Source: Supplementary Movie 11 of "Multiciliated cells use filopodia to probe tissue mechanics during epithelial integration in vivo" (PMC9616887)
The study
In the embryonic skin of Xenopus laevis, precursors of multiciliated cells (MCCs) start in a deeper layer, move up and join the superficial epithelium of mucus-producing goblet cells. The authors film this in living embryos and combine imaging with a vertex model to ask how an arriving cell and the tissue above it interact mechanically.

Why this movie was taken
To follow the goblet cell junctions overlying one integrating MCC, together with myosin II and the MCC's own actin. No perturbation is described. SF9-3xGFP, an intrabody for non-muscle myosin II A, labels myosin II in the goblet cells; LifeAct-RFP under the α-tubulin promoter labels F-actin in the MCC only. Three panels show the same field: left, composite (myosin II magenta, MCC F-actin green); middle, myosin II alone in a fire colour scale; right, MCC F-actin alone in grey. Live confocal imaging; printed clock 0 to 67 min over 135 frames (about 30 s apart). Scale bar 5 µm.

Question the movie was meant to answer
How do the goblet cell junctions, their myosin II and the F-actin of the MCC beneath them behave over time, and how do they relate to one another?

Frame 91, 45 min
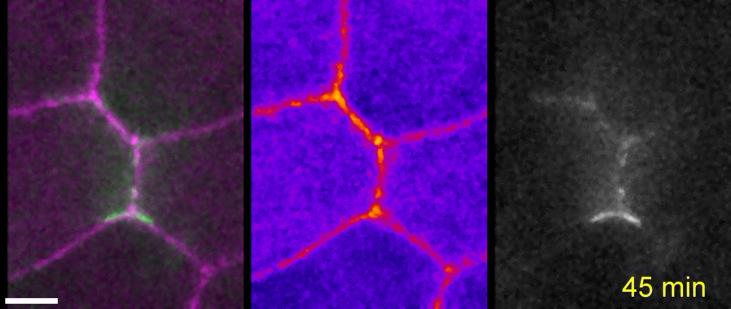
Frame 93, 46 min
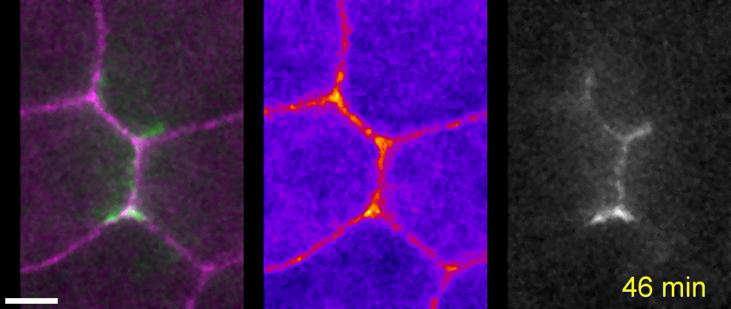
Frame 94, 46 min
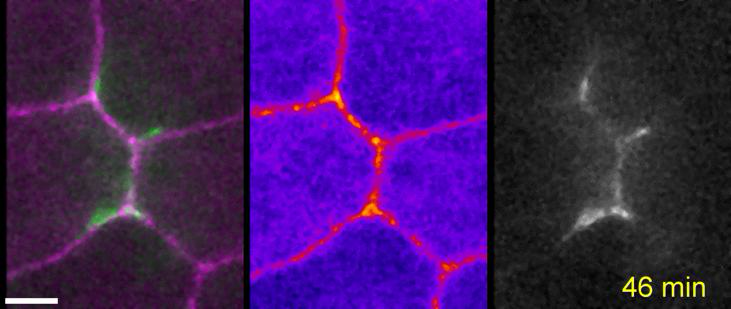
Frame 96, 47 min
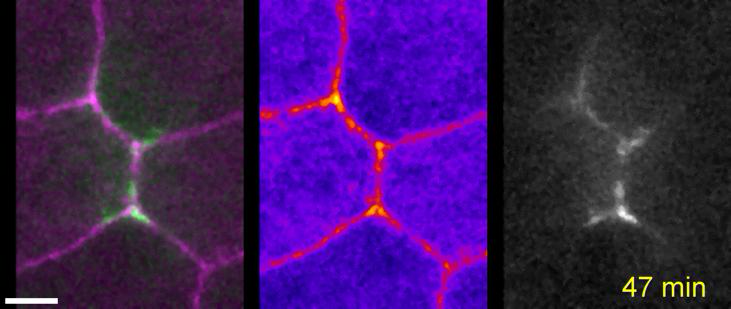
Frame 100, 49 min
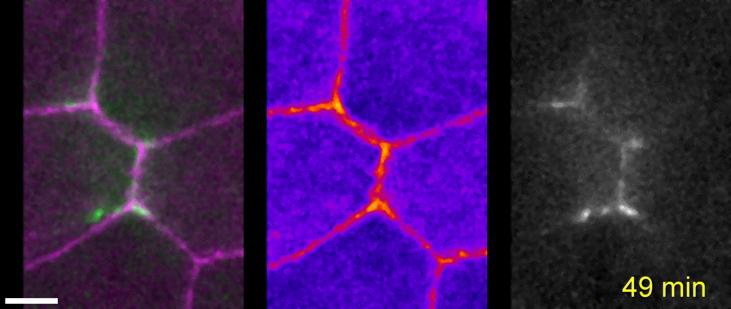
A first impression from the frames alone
A third goblet junction, outside the central chain, also shortens while the MCC grips it. The notes track only the two central junctions. By eye against the scale bar, this outer junction stays near 9 µm until about 45 min. It is near 7 µm by 49–50 min and remains close to that at 57 and 67 min. The MCC puts strong F-actin arms on its inner end in the same period (45, 47 and 50 min), and again at 57 and 62 min. Goblet myosin II on it stays modest, unlike on the central junctions. If the shortening is real, the MCC may reel in a junction through a protrusion along it with little added goblet myosin, and the contracting zone would be a forked set of edges meeting at the lowest vertex. Lengths are rough eye estimates, and the causal reading is inference.

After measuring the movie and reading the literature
A third skin junction shortens; cause unknown
While a multiciliated cell pushes up into frog embryo skin, one further cell border beside the two above it shortens by about a quarter, later and more slowly than first noted; neither reeling-in by the cell nor a general drawing-in of the tissue passed the tests made here.

First, what failed or could not be run. The note's control, other outer edges in this movie, is impossible: only one has both ends in view. The reeling-in reading failed its timing test, and my own first alternative, a contracting network, failed in Movie 9. The cause is open.

As an MCC rises into the goblet layer it meets a chain of goblet junctions. The note says that a third junction, hanging off the lowest vertex, is drawn in while the MCC grips it. For this one edge (1 of 1 measurable, 1 movie) the shortening is seen. It held about 9-9.8 µm for half an hour, stretched by about 1 µm at 36-42 min, and shrank to about 7-7.7 µm by about 60-67 min. At 49-50 min it was still about 8.5 µm, not 7. Goblet myosin on it is low but rises after shortening starts.

MCC F-actin sits on its inner end, with little or none at the outer vertex. The longest arm came at 30-36 min and was followed by stretching. Arm brightness does not follow the rate of shortening, and similar arms lie on other edges. This edge also does not shorten in step with the central one.

Other movies help only indirectly. In Movie 12 one extra edge, covered by MCC actin at both ends, went from 11.2 to 5.5 µm and re-extended to 10.4 µm after the MCC left. In Movie 9, windows with signal at both ends shortened by at least 23% in 57% of cases (11 edges), against 6.8% at one end (7 edges) and 6.7% without strong signal (36 edges). Looser definitions raise the one-ended figure to 10-24%, so a weak effect remains possible. A short edge also fits more easily under one MCC, so this association does not prove cause. Edges touching a shortening edge, but not gripped at both ends, lengthened (median 1.16, 13 edges), which speaks against simple network drawing-in.

Ordinary remodelling is therefore the least unsupported reading: 22% of 36 Movie 9 edges without strong MCC signal shorten this much at some time. Its persistence to the end of the movie counts against it.

The source paper shows the edge in Fig. 5a without marking or plotting it. It already reports vertex pulling and junction collapse, average traces, loss of remodelling when MCC myosin is blocked, and, in review, collapse of different junctions by one cell. What is left is one unplotted edge, and an exploratory lead: whether collapse needs MCC contact at both vertices.

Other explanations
1. Network contraction around the MCC, about 0.25. FOR: V1-V4 and V2-V4 distances fall; the fall starts near 43 min as V2-V3 resumes shortening; myosin rises late. AGAINST: V1-V2 lengthens meanwhile; both a check tests above.
2. MCC reels in this edge through an arm at one end (the note), about 0.12. FOR: bright inner-end F-actin during the fall; the arm grows again at 57-67 min. AGAINST: little or no signal at V4; longest arm preceded stretching; no arm-rate correlation; similar arms on other edges; one-end edges at background in Movie 9 at all three thresholds tried (6.7%, 6.8%, 4.3%). Counting less strict one-end edges gives 9.6%, 11.8% and 23.6% against 6.7%, 6.7% and 8.8%, and late frames alone 18.5% against 11.4% (5 edges), so a weak effect is not excluded.
3. MCC holds V4 below the imaged plane, about 0.12. FOR: in Movie 12 one extra edge went 11.2 to 5.5 µm with F-actin at both ends and back to 10.4 after the MCC left. AGAINST: no signal at V4 here; Fig. 5e does not show V4.
4. Tilt, focus or registration, about 0.06. AGAINST: V1-V2 lengthens; vertices stay sharp.

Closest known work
Nearest: PMC9616887 (source, opened). Same: MCCs pull on vertices; several junctions collapse into higher-fold vertices; myosin in goblet cells comes after shortening starts; junctions re-extend on loss of contact. What is left as new: the length trace of this one unplotted edge, and an exploratory split by MCC signal at one versus two vertices. PMC6037471 (opened in part): in Drosophila, vertices of a contracting interface move independently, so one end can change an edge's length; no inserting cell. Seen only as search openings, not opened: PMC11500814 (vertex model of rosettes), PMC10247533 (rosettes and radial intercalation in mouse), PMC12274442 (calcium in MCC emergence).

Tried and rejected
Network contraction was my leading explanation until the a check adjacency test went against it. Two trackers failed in places (a check lost V2; a check lost V4 early) and a wide-ray refinement biased V2; replaced by hand anchors plus refinement, which reads about 0.2-0.7 µm above the hand values at most frames. F-actin from the grey panel is contaminated by the printed clock near V4, so a check values there are discarded and a check used. Movie 9 cut-offs (38 units, ratio 0.77, 6-13 µm) were set after seeing data; a cut-off sweep keeps both-ended edges highest (29%, 57%, 59%; 21, 11, 6 edges) but the contrast with looser one-ended edges shrinks at the highest cut-off. Windows overlap and come from one movie. MCC signal at both ends may follow from shortening, since a short edge fits under one MCC, so that association does not show cause.

